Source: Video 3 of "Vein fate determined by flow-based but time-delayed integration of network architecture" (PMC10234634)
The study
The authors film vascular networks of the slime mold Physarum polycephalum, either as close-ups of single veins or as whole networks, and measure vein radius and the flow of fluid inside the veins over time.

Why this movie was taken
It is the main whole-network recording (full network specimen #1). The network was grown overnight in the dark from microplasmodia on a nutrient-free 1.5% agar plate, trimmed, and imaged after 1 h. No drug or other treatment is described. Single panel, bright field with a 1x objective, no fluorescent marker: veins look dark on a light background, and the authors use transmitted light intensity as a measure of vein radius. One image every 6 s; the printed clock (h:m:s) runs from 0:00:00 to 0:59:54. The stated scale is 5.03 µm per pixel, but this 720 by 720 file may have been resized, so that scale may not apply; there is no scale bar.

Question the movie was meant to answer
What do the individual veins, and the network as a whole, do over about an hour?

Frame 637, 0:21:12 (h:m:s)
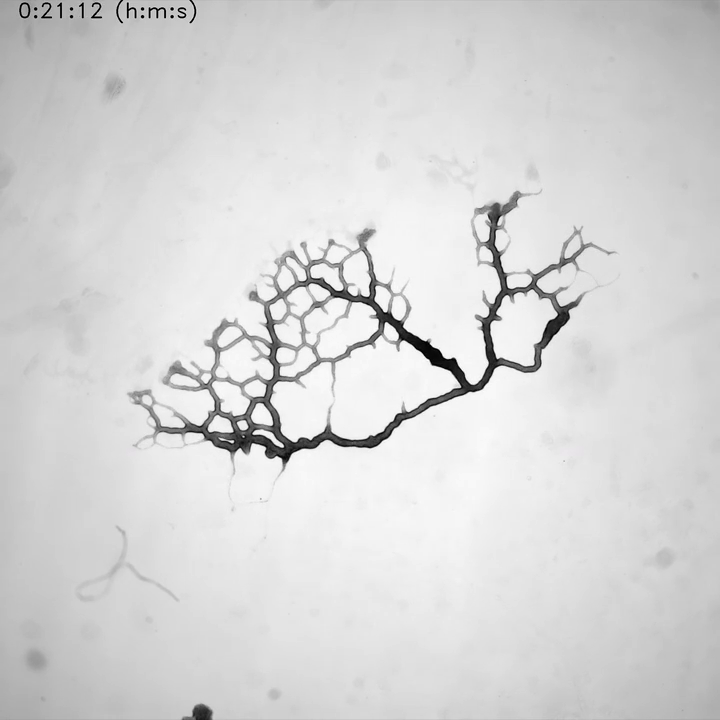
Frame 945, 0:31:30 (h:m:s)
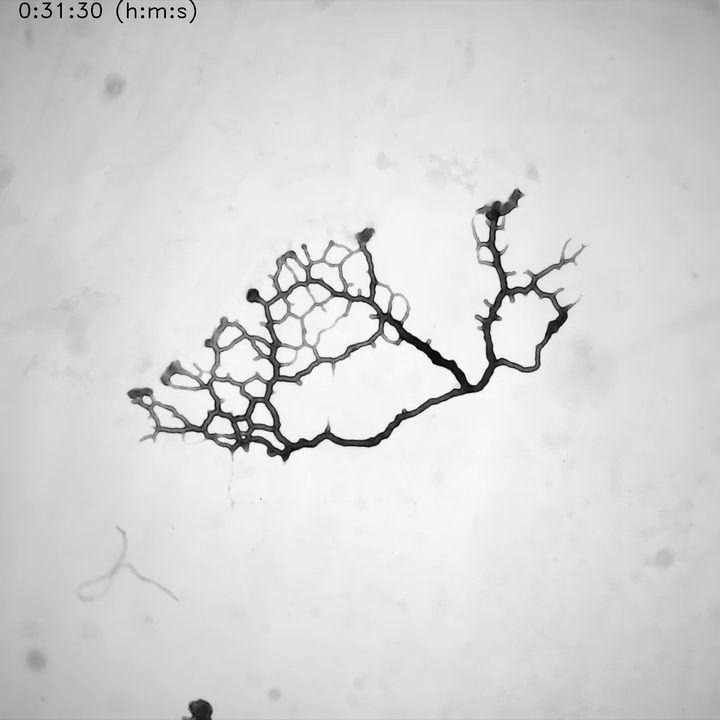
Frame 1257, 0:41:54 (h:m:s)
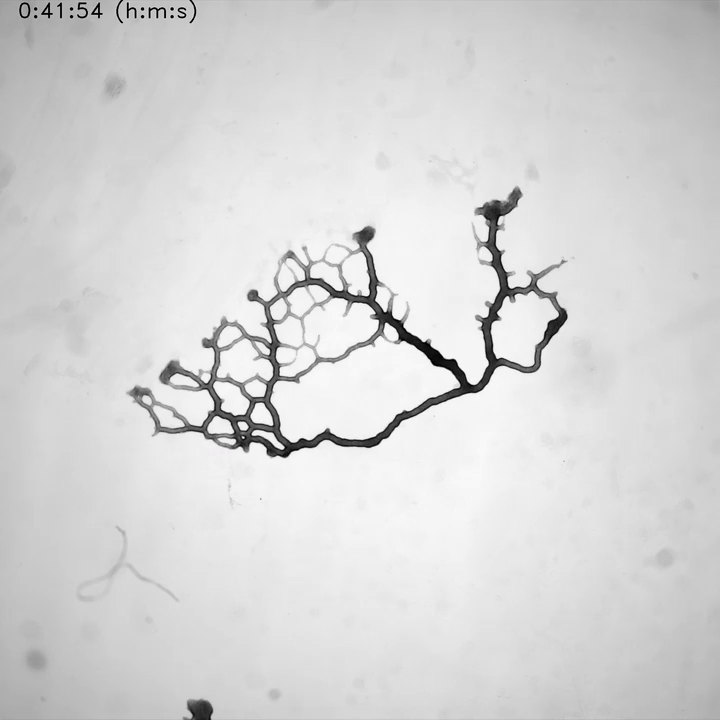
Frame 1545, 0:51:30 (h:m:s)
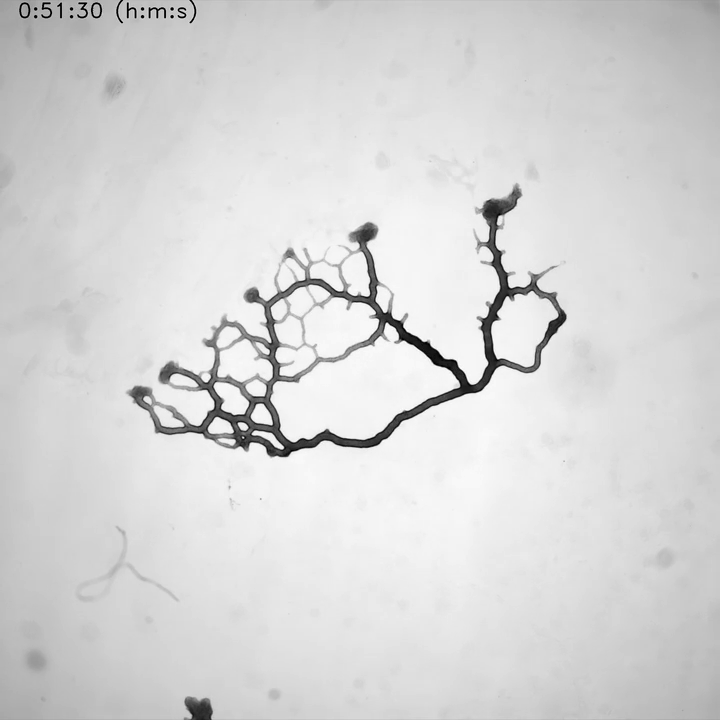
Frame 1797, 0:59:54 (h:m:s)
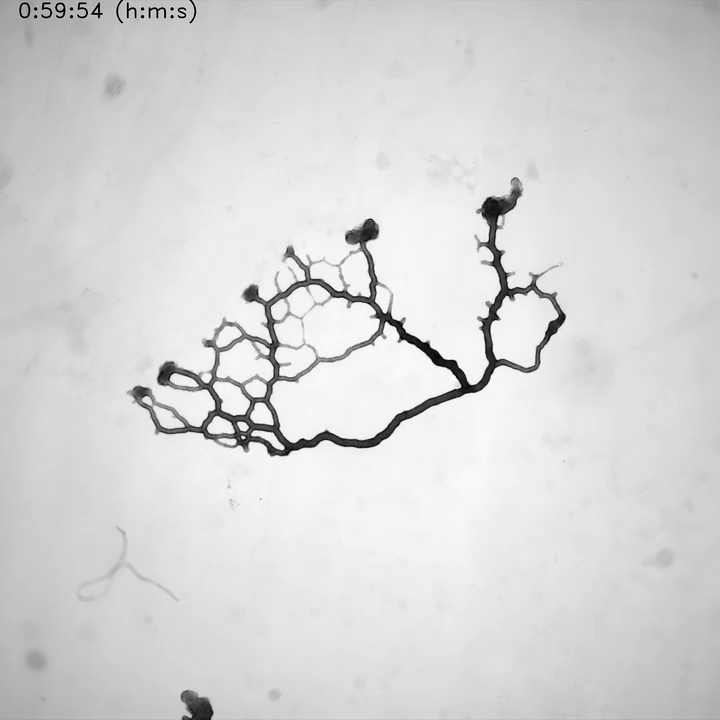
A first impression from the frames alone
Strong, regular front pulsing emerges after the network has been simplified. In the kymograph the terminal tip shows weak, irregular modulation early, then high-amplitude regular beats from about frame 1200. The notes report the two lobes filling alternately in the last half hour. By then many loops and bridges are gone and one trunk still joins two lobes. Losing parallel paths could turn a many-loop oscillator into a two-compartment pump (inference). This would be feedback from remodelling onto contraction, the reverse of the usual question of how flow shapes veins. More mass in the tip could by itself enlarge the signal.

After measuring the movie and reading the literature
Front beats look bigger mainly because it thickens
In one filmed slime mold the front seems to start beating strongly late on mainly because material has collected there, and the late see-saw between its two lobes appears wherever the network is cut in two, so it is no sign of a new two-part pump made by losing veins.

The first reader saw weak, irregular pulsing at the front become strong and regular, with the two lobes filling by turns, and suggested that losing veins had made the network a two-compartment pump. Several tests come out against this, and the cutting experiment that would settle it cannot be run here.

The front is the clearer half. In raw absorption the tip's beat grows about threefold, but the tip thickens too. Divided by its own mean, the beat is 0.075 in the first ten minutes and 0.097 in the last, and amplitude scales with mean with a slope near 1.1. Regularity does not emerge: the tip beats about every 106 s from early on, with an interval variation of 0.09, better than later (0.18, 0.14). So the reader's own caution about mass is mostly right. Not explained are a 1.6-fold step near min 40, and specimen 3, where thickening fans also beat relatively harder.

The lobes do oppose each other late: at 15 of 18 left-lobe peaks in the second half the right lobe is low. In the first half the relation is not fixed (10 of 18). They move together only around min 0-10 and 20-28. The sign changes near min 28-32.

That is not particular to the lobes. When the network was divided by 120 arbitrary straight lines, 119 opposed in the second half, against a median correlation of about zero in the first. Any two parts of a nearly constant total must oppose each other. What changed is network-wide: the swing in total absorption falls from 2.5% to 0.9%. The lobe split changes most, so a lobe-specific part remains possible. After min 40 four of six readouts weaken or lose the opposition.

Pruning is a poor cause. One junction links the lobes at all six times tested, and the paper's map greys that link, its code for bottlenecks and dangling ends. The right lobe lost its loops by min 22.5, and the total stayed at 28-27 across the change. Neither of the two other whole networks shows relative beat rising steadily as loops go. A dense plug beside the junction drained just before, but that is one coincidence.

The source paper averages the beat away and, in the eleven figures opened, plots no lobe phase. The nearest paper read, PMC8782570, describes switching between contraction patterns and variability even in a single tube. What is left is one descriptive case; mechanism is untested.

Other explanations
Lobe-specific spontaneous switch of contraction pattern at min 28-32 (about 15%). For: the largest change of any split; 15 of 18 late beats opposed; exceeds all circular shifts, 95% range -0.83 to 0.84. Against: 119 of 120 splits also oppose late; first half only 10 of 18 and p 0.06; after min 40 four of six readouts weaken or lose it; dominant-mode share flat (0.48, 0.38, 0.52, 0.55, 0.51, 0.51). Untested: cause.

Dense plug beside the junction drains and frees the link (about 10%). For: diagonal-trunk OD peaked near min 24 and fell about a third by min 30. Against: OD of the neck itself stays 177-234 all hour; one coincidence in one specimen.

Pruning turns a many-loop oscillator into a two-compartment pump (about 8%). For: loops fall from 33-40 to about 20, and opposition is late. Against: single bridge at 6 of 6 times and in the paper's grey link in Fig 4B; right-lobe loops went 4 to 1 by min 22.5, about 7 min early, and the total was 28 to 27 across the change; right-lobe relative beat is non-monotonic (0.023, 0.033-0.035, 0.018, 0.057, 0.036); 0 of 2 other networks agree. A delayed effect is not excluded.

Illumination, repeated frames (under 2%): checks. OD nonlinearity is a real limit: in-phase total swings cannot be literal volume swings, and specimen 2 shows positive r in arbitrary splits throughout (median 0.63, 0.71), so the sign of a split depends partly on readout or specimen.

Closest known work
PMC8782570 (opened, passages read; eLife 2022, Emergence of behaviour in a self-organized living matter network). Same: ~100 s network contractions in Physarum, mode amplitudes varying by orders of magnitude, switching between dominant patterns, regular pumping linked to front growth, and a specimen reduced to one tube with a front at each end. It finds large variability in the single tube too and says this rules out that complexity only mirrors morphology, which speaks against the pruning idea. Different: no analysis against loop number and no two-lobe correlation in the passages read. Left as new: only a descriptive case, one unstimulated two-lobed network in which the common swing shrinks and opposition follows.

PMC10234634 (source, opened): same film, vein growth and loss, no lobe phase.

PMC6478327 and PMC4057197 (title and opening only; not opened): flow and contraction-pattern models in small Physarum. Classical work on coupled Physarum oscillators is recalled from memory and was not returned by searches 16 and 29, so it is a lead only.

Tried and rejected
Duplicate frames and flicker. Loop counts against amplitude: no match in time. Parallel bridges: none at 6 of 6 times. Cut position: little effect. Arbitrary splits: 119 of 120 oppose late, so my earlier reading of a lobe switch was narrowed. Earlier statement that the lobes beat together in the first half was too strong (10 of 18). Alternative readouts: late antiphase lost or weak in four of six. Edge-trunk exchange within lobes as the early state: thick-thin r -0.52 in the right lobe but only -0.24 in the left, so not established. Dominant-mode share against loops: main flat, specimen 2 no rise, specimen 3 rose 0.51 to 0.69, mostly in its first two of six windows. Persistent-vein relative amplitude in specimen 3 rose once (0.030 to 0.060), then 0.064, 0.055, 0.046, 0.052; specimen 2 0.036, 0.062, 0.046, 0.045, 0.057, 0.056; specimen 1 0.099 to 0.082. First processing of the other movies failed on memory and was rerun. Printed clocks of specimens 2 and 3 run 1 s per image while legends say 6 s, so no periods in seconds are claimed there.

